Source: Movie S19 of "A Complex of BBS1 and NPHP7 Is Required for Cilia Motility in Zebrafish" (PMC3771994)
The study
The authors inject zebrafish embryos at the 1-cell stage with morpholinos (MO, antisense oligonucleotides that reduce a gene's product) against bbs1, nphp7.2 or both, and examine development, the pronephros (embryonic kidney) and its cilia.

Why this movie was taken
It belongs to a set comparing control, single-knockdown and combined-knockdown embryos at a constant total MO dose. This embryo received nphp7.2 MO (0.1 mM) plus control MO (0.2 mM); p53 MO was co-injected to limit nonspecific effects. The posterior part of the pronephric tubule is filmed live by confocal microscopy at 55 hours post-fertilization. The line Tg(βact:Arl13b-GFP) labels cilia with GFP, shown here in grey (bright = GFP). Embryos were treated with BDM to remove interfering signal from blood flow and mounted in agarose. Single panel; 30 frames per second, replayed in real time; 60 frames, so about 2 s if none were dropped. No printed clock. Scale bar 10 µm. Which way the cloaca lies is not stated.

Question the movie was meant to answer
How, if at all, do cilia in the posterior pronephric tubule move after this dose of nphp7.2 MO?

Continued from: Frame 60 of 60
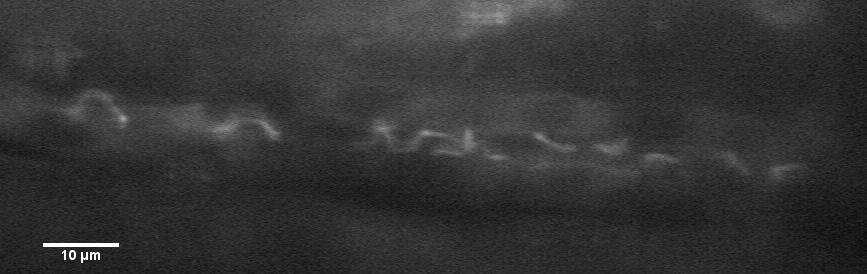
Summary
Pronephric cells extend cilia whose dyneins slide microtubule doublets, making bends that normally travel from base to tip and help drive fluid toward the cloaca. Arl13b-GFP shows the ciliary membrane, and therefore the bending but not the flow. After nphp7.2 knockdown, cilia changed shape from the first interval (0–33 ms) to the end (1.97 s), while the surrounding tissue stayed still. The hooked cilium alternated between arch and S, advancing unevenly. If its bends run base to tip, it beat at about 13–30 Hz.

The bright-tipped cilium changed smoothly, growing similar broad arches at about 0.2, 0.5, 0.8, 1.2, 1.5 and 1.9–2 s. Its 8–12-frame cycle probably reflects a beat averaging 27 Hz aliased by 30-frame-per-second sampling, though a real beat near 3 Hz would look alike. The drooping cilium beside the cluster shortened its cycle from eight or nine frames to four, fitting a drift from about 26–27 to 22–23 Hz, or from 3–4 to 7–8 Hz. The L-shaped cilium curled and unfolded around one fixed end, while overlapping cilia in the central cluster rearranged repeatedly. One faint slanted cilium near the far end kept its tilt, but its in-focus stretch ran along it several times, so it also moved.

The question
The visible cilia remain motile after this dose of nphp7.2 MO: they bend repeatedly and reverse curvature, so general paralysis is excluded. The movie answers this part clearly. Curvature reversals in the hooked cilium (frames 2–5, 53–60), the bright-tipped one (8–11, 48–51) and the L-shaped one (41–48) show it best. No cilium is convincingly stalled; the faint one moves least, perhaps mostly across the focal plane.

Set beside companion movies, about 70% of the ciliary area here fluctuates well above tissue noise, close to 75% in a posterior tubule given control MO alone and far from 12% in one given both knockdowns. Whether the beat is fully normal is answered only partly. Several cilia fit rates near or above the reported 20 Hz, but one or two samples per beat leave rate and wave direction ambiguous in the control too. Mild slowing, irregularity or loss of flow could be missed, and this compares single embryos.

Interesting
First, the bright-tipped, hooked and L-shaped cilia all seem anchored at the same side, with free ends pointing the same way along the duct. This could mean preserved planar polarity, presumably toward the cloaca. However, the slanted cilium just beyond the L seems fixed at the opposite end, so confidence is low to moderate, and all bases are inferred. Labelling basal bodies and tracking injected dye would test it.

Second, one cilium keeps a bright spot at its moving tip from frame 1 to 60. It might be a swelling, trapped membrane cargo or a budding vesicle, or simply a tip turned toward the objective. The location is fairly certain, the meaning is not. Volumetric imaging, electron microscopy and counts in controls would help.

Third, the hooked cilium advances unevenly, the bright-tipped one progresses smoothly, and the drooping one drifts steadily in rate. Local crowding, fluid coupling or uneven loss of gene product could cause this, but so could sampling. Confidence is low. Imaging at 250 or more frames per second in control and knockdown embryos would show whether the rates truly vary.

